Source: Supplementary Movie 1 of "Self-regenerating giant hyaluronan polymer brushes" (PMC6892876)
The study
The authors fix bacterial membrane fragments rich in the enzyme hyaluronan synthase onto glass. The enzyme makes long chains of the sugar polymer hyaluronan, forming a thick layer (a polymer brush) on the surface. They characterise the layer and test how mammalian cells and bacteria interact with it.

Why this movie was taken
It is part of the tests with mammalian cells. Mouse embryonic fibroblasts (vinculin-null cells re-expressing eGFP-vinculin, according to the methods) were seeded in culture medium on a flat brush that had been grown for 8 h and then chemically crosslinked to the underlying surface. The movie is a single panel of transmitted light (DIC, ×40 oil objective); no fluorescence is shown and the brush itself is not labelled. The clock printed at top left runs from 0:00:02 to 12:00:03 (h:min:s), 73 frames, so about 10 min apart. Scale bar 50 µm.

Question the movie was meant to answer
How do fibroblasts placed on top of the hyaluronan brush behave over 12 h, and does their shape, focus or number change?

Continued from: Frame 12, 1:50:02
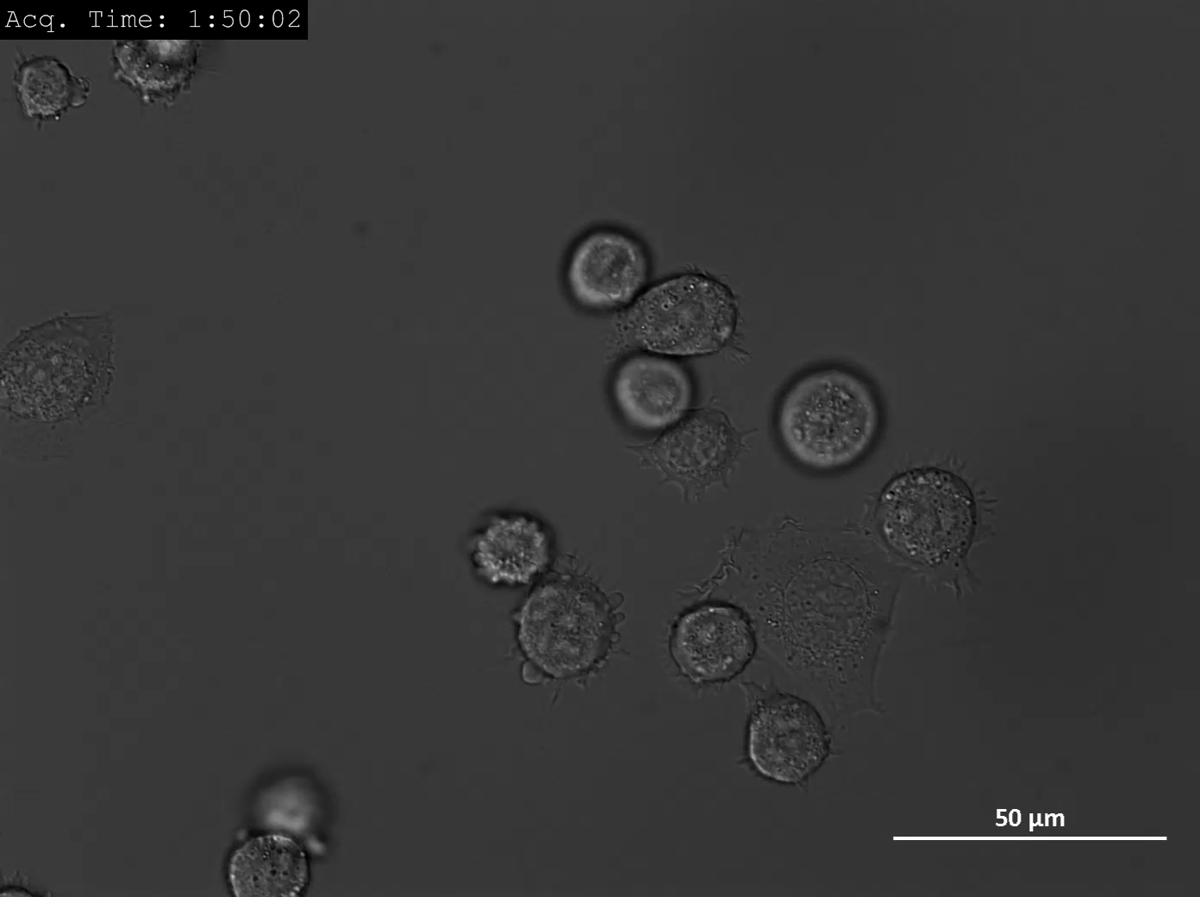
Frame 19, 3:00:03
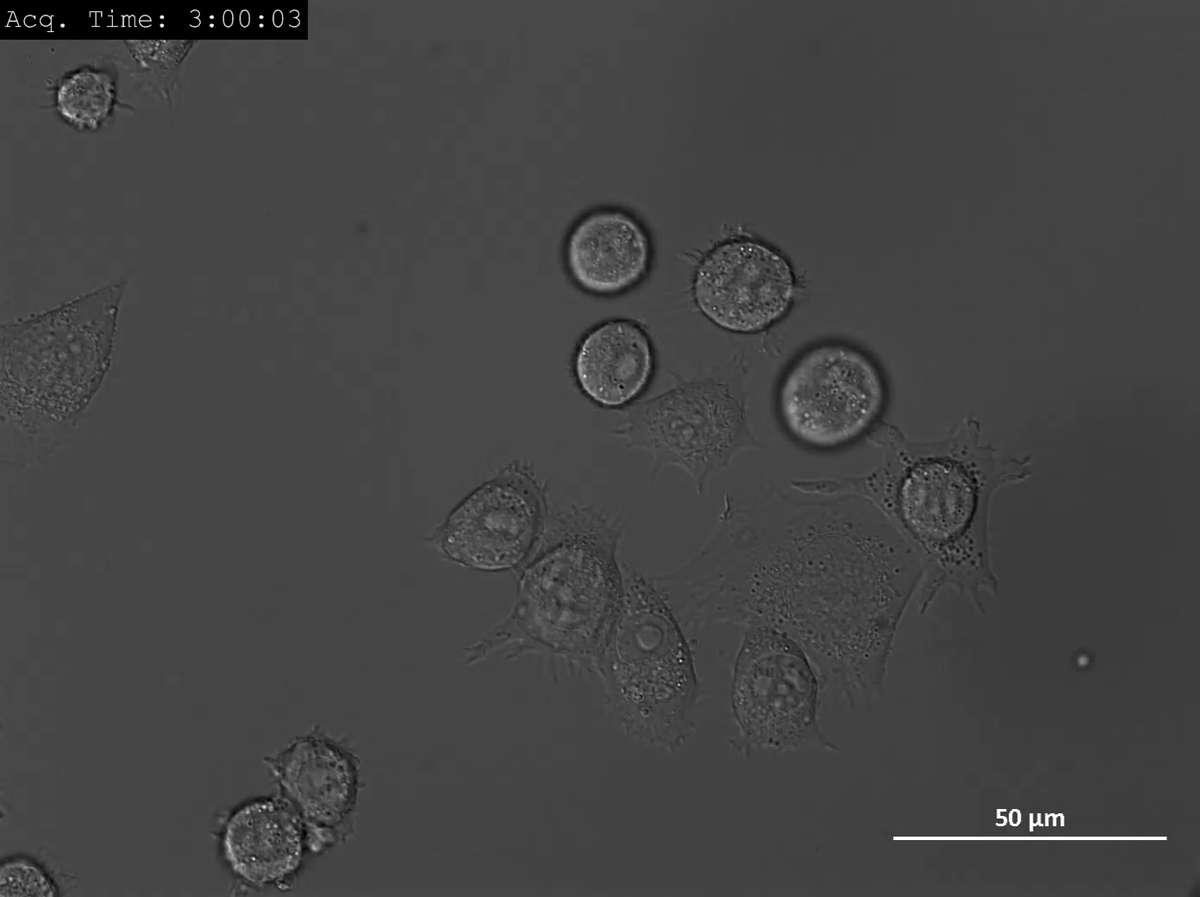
Attachment is now spreading through the population, though some holds still fail. The blebbing fibroblast left of the lower cluster smooths first, then flattens after about 2:20; its larger neighbour also sheds a big bleb and gains a skirt, so its earlier unstable hold was a delay. The compact cell beside the flattened one thins within ten minutes and shifts about 12 µm toward them. The blurred cell near the lower edge settles into focus and grows spikes, so being raised probably postponed its contact with the surface. The long-blurred cell of the former trio sharpens too, its nucleus clear by 2:40, so it has probably come down, but it stays round.

The right-hand cell first broadens, then draws its body compact between long arms, as expected when actomyosin pulls against a few anchored tips. The top cell of the former trio fails this test: it narrows into two thin tails at 2:50, then is round and about 11 µm from its start by 3:00. Its contraction probably exceeded its adhesion.

Three smooth, round central cells remain unspread, so the brush may slow attachment, but without bare glass for comparison this is unproven.

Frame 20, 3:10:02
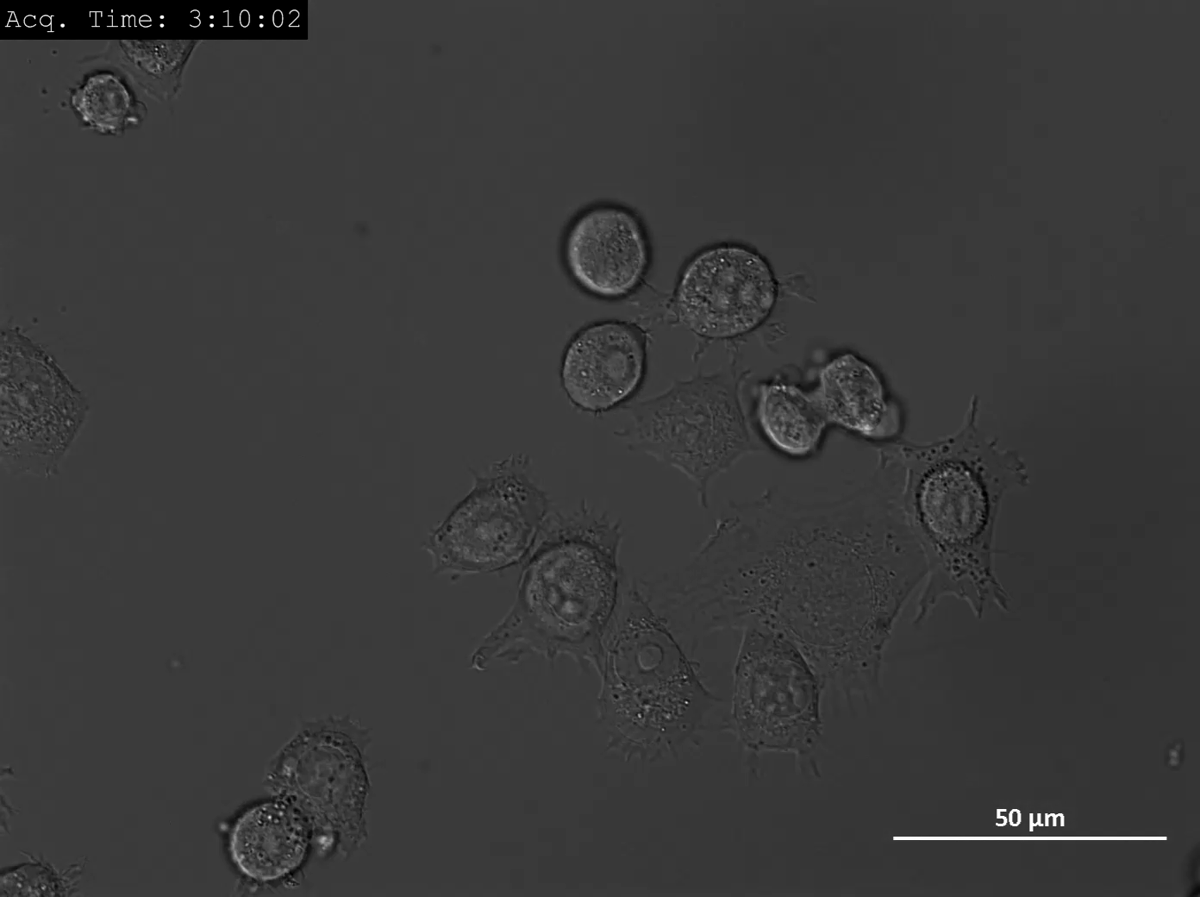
One fibroblast is dividing. The largest of the smooth, round central cells, about 18 µm across at 3:00, has become two lobes of roughly 12–14 µm joined by a narrow waist. Its round neighbours are all still present, so a collision is unlikely. An actomyosin ring has probably pinched it in the middle, and the pale blebs on the daughters' outer sides fit pressure released at the poles, as in other dividing cells. Whether the bridge has been cut is not visible. In cultured mammalian cells mitotic rounding usually lasts about an hour, so it explains only the last part of this cell's roundness. It has been compact since the start and divides without ever visibly spreading, probably because it was already committed to division when seeded; its earlier hours still count as slow attachment.

The blebbing-free round cell above it now sends out small fans, probably testing the surface. The left-edge cell withdraws its long pointed corner by tens of micrometres, and the right-hand cell loses an arm while extending another, so spread cells are still remodelling their holds.

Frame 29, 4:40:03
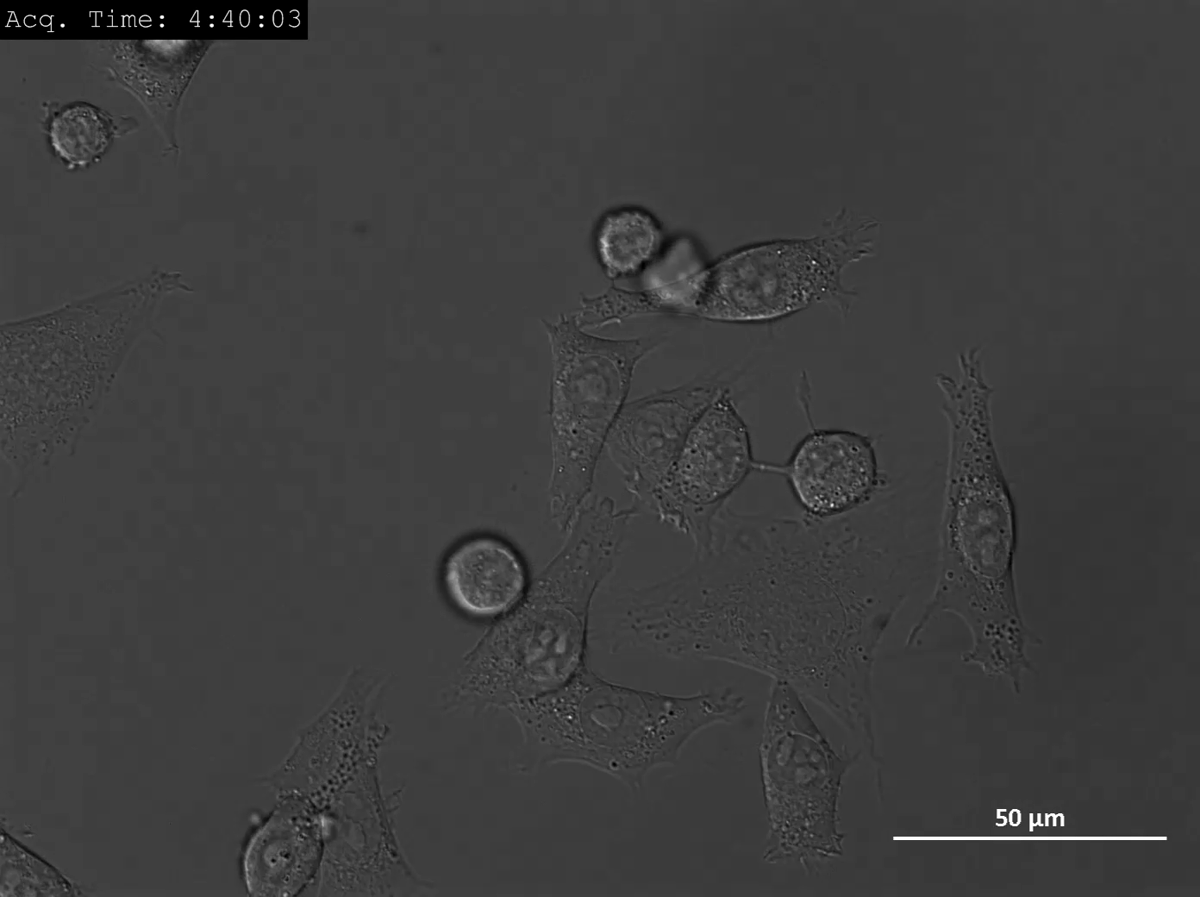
A second fibroblast divides, and the first division moves toward separation. By 3:20 the uppermost smooth, round cell has become two small, touching cells that bleb until about 4:00, then smooth. The lower one blurs by 4:20, probably lifted onto its spreading neighbour. Like the first, that parent had stayed compact since the start and divided without visibly spreading, so early divisions here do not depend on prior flattening, and mitosis explains only the end of its roundness.

The first pair's daughters round up, then move apart after 4:00, drawing out a bridge about 7 µm long at 4:40. So abscission is not visibly complete 90 minutes after furrowing. The left daughter is already respreading; the right one remains round.

The other two round central cells have spread and elongated, one to about 54 µm with fans at both ends; the right-hand cell also becomes a spindle. Traction between opposite adhesions probably drives this polarisation. Between 4:10 and 4:20 one spread cell left of the cluster becomes a smooth, 15 µm sphere, probably entering mitosis, although simple detachment is possible.

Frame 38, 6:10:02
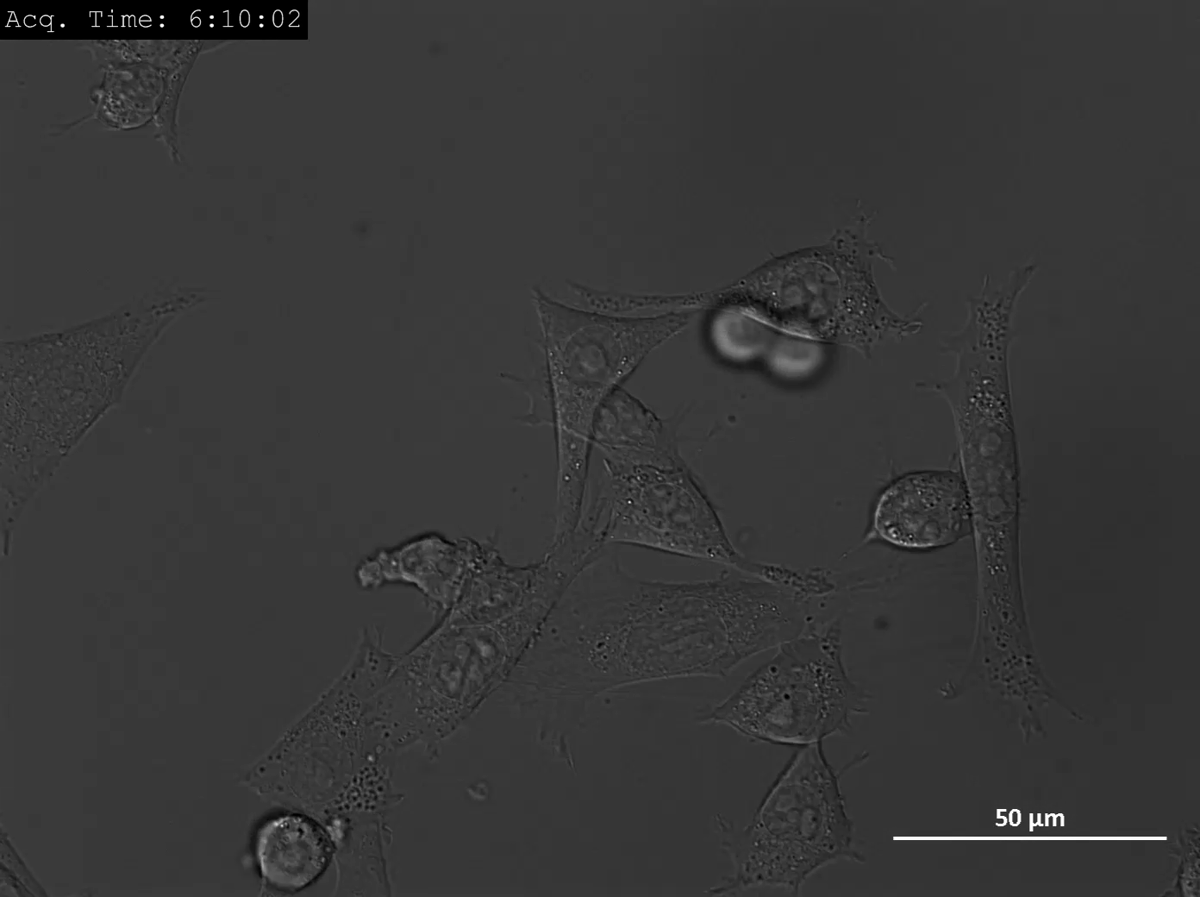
The fibroblasts now both multiply and crawl. The smooth sphere left of the cluster elongates by 5:00 and is two cells by 5:10, so it was in mitosis rather than simply detaching. Its daughters regain their hold unequally: one flattens against its spread neighbour from about 5:40, while the other blebs, lifts and blurs between 5:20 and 6:00, then returns largely to focus at 6:10 as a ragged, unspread body.

The first pair's bridge persists until at least 5:20, but no continuous strand is visible at 6:10, so abscission has probably finished two to three hours after furrowing. The left daughter lengthens into a tail, while the right recompacts. The second pair stays round and raised about three hours after dividing and shifts roughly 13 µm together between 5:40 and 6:00, perhaps because it lacks surface contact, although poor viability is possible.

Below the flattened cell, which narrows, one fibroblast stretches and moves about 30 µm rightward, then withdraws its long tail after 6:00. That sequence indicates traction-driven migration with rear release, unlike the early drifting. The right-hand spindle lengthens from about 63 to 87 µm.

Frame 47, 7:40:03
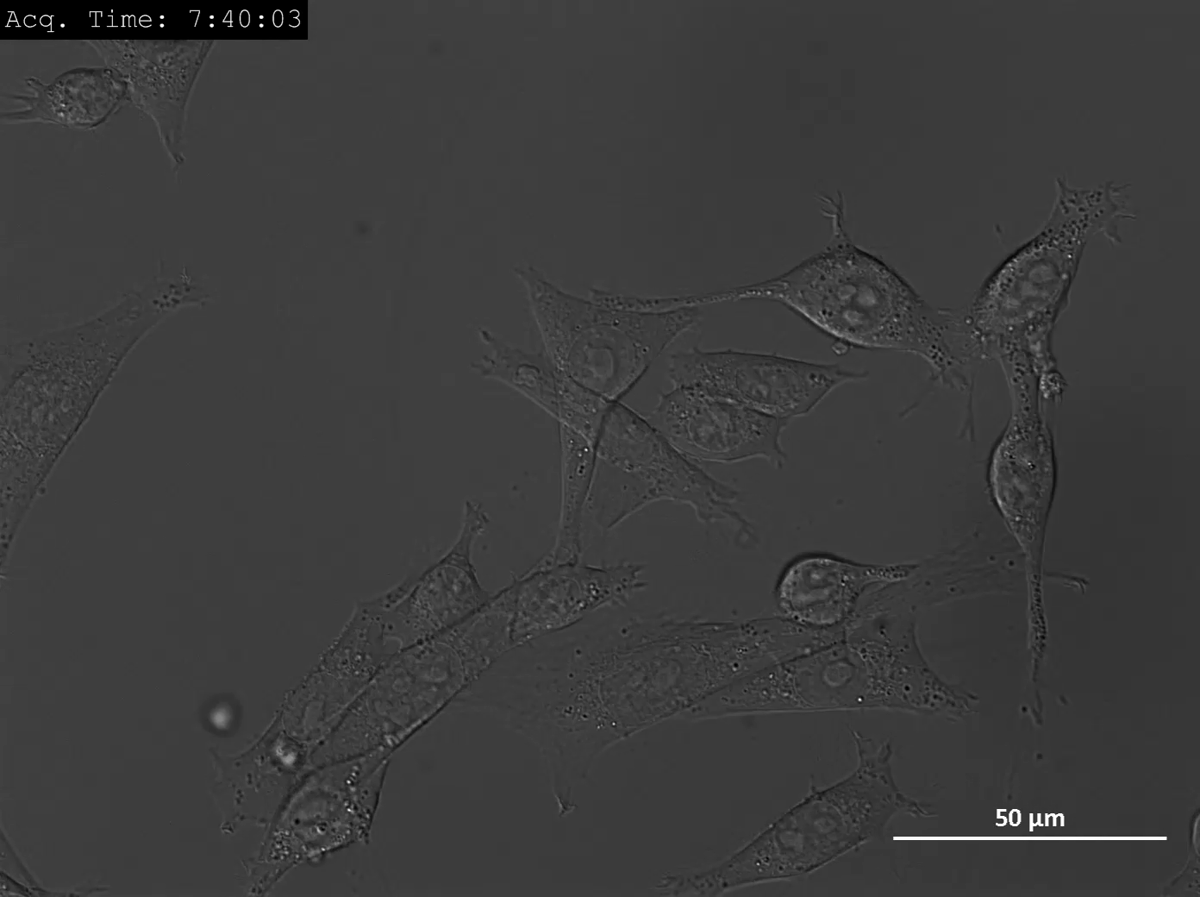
The fibroblasts complete their return to the surface after division, so rounding was a pause rather than a failure to adhere. The second pair drops into focus by 6:40; one daughter grows points and flattens by 7:00, and its sister follows between 7:20 and 7:40. That order supports lack of surface contact as the cause of delay and removes the doubt about viability. The third pair's hold is still reversible: the ragged daughter is a smooth dome by 6:30, its flattened sister compacts by 7:10, and both are spread and elongated at 7:40. The sphere near the lower left respreads without visibly dividing in this interval.

Migration also continues. A central cell moves about 30 µm rightward, fastest around 7:00–7:20, draws out a thin tail and then releases it, becoming compact behind a forward process. The right-hand spindle's body shifts about 30 µm upward as its rear shortens, while the first pair's right daughter stretches along it, probably guided by contact. Actomyosin contraction probably outpulls the rear adhesions in both movers.

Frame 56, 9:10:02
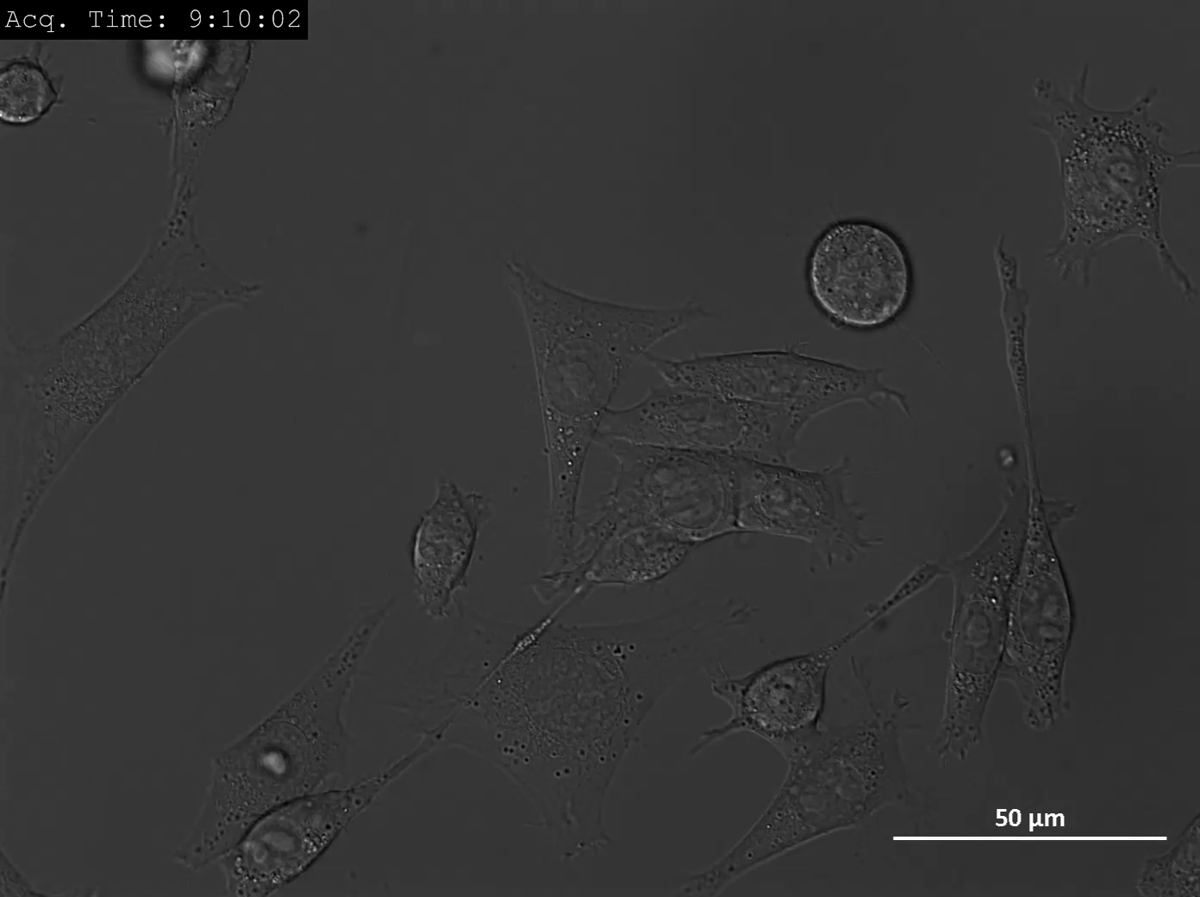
The fibroblasts now move mainly by releasing and remaking holds, and one is probably entering mitosis. The large cell beside the right-hand spindle withdraws its long tail by 8:10, is still elongated with a visible nucleus at 8:40, then becomes lemon-shaped at 9:00 and a smooth, blebless 18 µm sphere at 9:10. Its nuclear outline is gone and a thin retraction fibre is left behind, as expected when adhesions disassemble and the cortex stiffens, but division has not been seen yet.

Between 8:20 and 8:30 the lower-left chain breaks up. Its large middle cell, recognisable by a nucleus with many nucleoli, jumps about 30 µm into the central cluster with the two small cells beside it. The lowest cell stays anchored and is drawn out into a straight tail roughly 40 µm long, still joined to the cluster. Tension across that contact probably pulled the middle cell off its lower adhesions. The flattened cell loses its right side by 8:20, then respreads broadly by 8:40. The right-hand spindle also frees its rear, shifts about 16 µm and becomes many-pointed, while the daughter beside it slides the opposite way, trailing a long tail. Adhesion is therefore strong enough for traction yet readily reversible.

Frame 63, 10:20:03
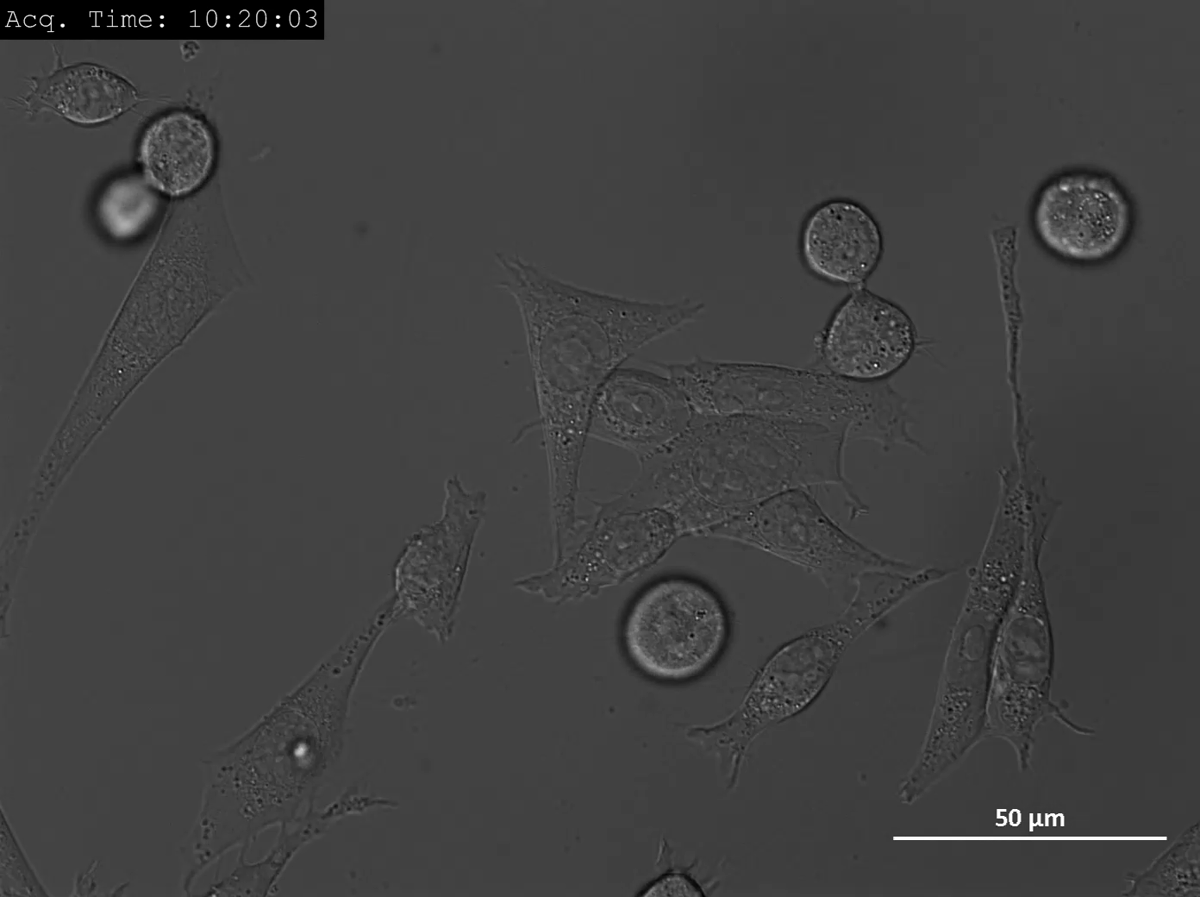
The fibroblast that rounded at 9:10 has divided, confirming mitotic entry. It stays a smooth sphere until 9:40, is slightly oval at 10:00 and has two lobes by 10:10. Its 14–16 µm daughters remain joined by a thin neck at 10:20, so cytokinesis is incomplete.

Two more fibroblasts probably enter mitosis. The broad flattened cell pulls in from its wide footprint between 9:40 and 10:00, leaving an 18 µm sphere; the many-pointed cell at upper right narrows, then rounds among short retraction fibres. Even the best-spread cell can thus release quickly, probably by dismantling adhesions while its cortex tightens, although detachment remains possible until they divide.

Elsewhere, the lower spindle disappears between 10:00 and 10:10 as a compact cell appears at the bottom edge, near its tail, so it probably recoiled. At upper left, a spread cell rounds beside a raised one, while a formerly round neighbour stretches out by 10:00. Cells continue to cycle between spread and rounded states.

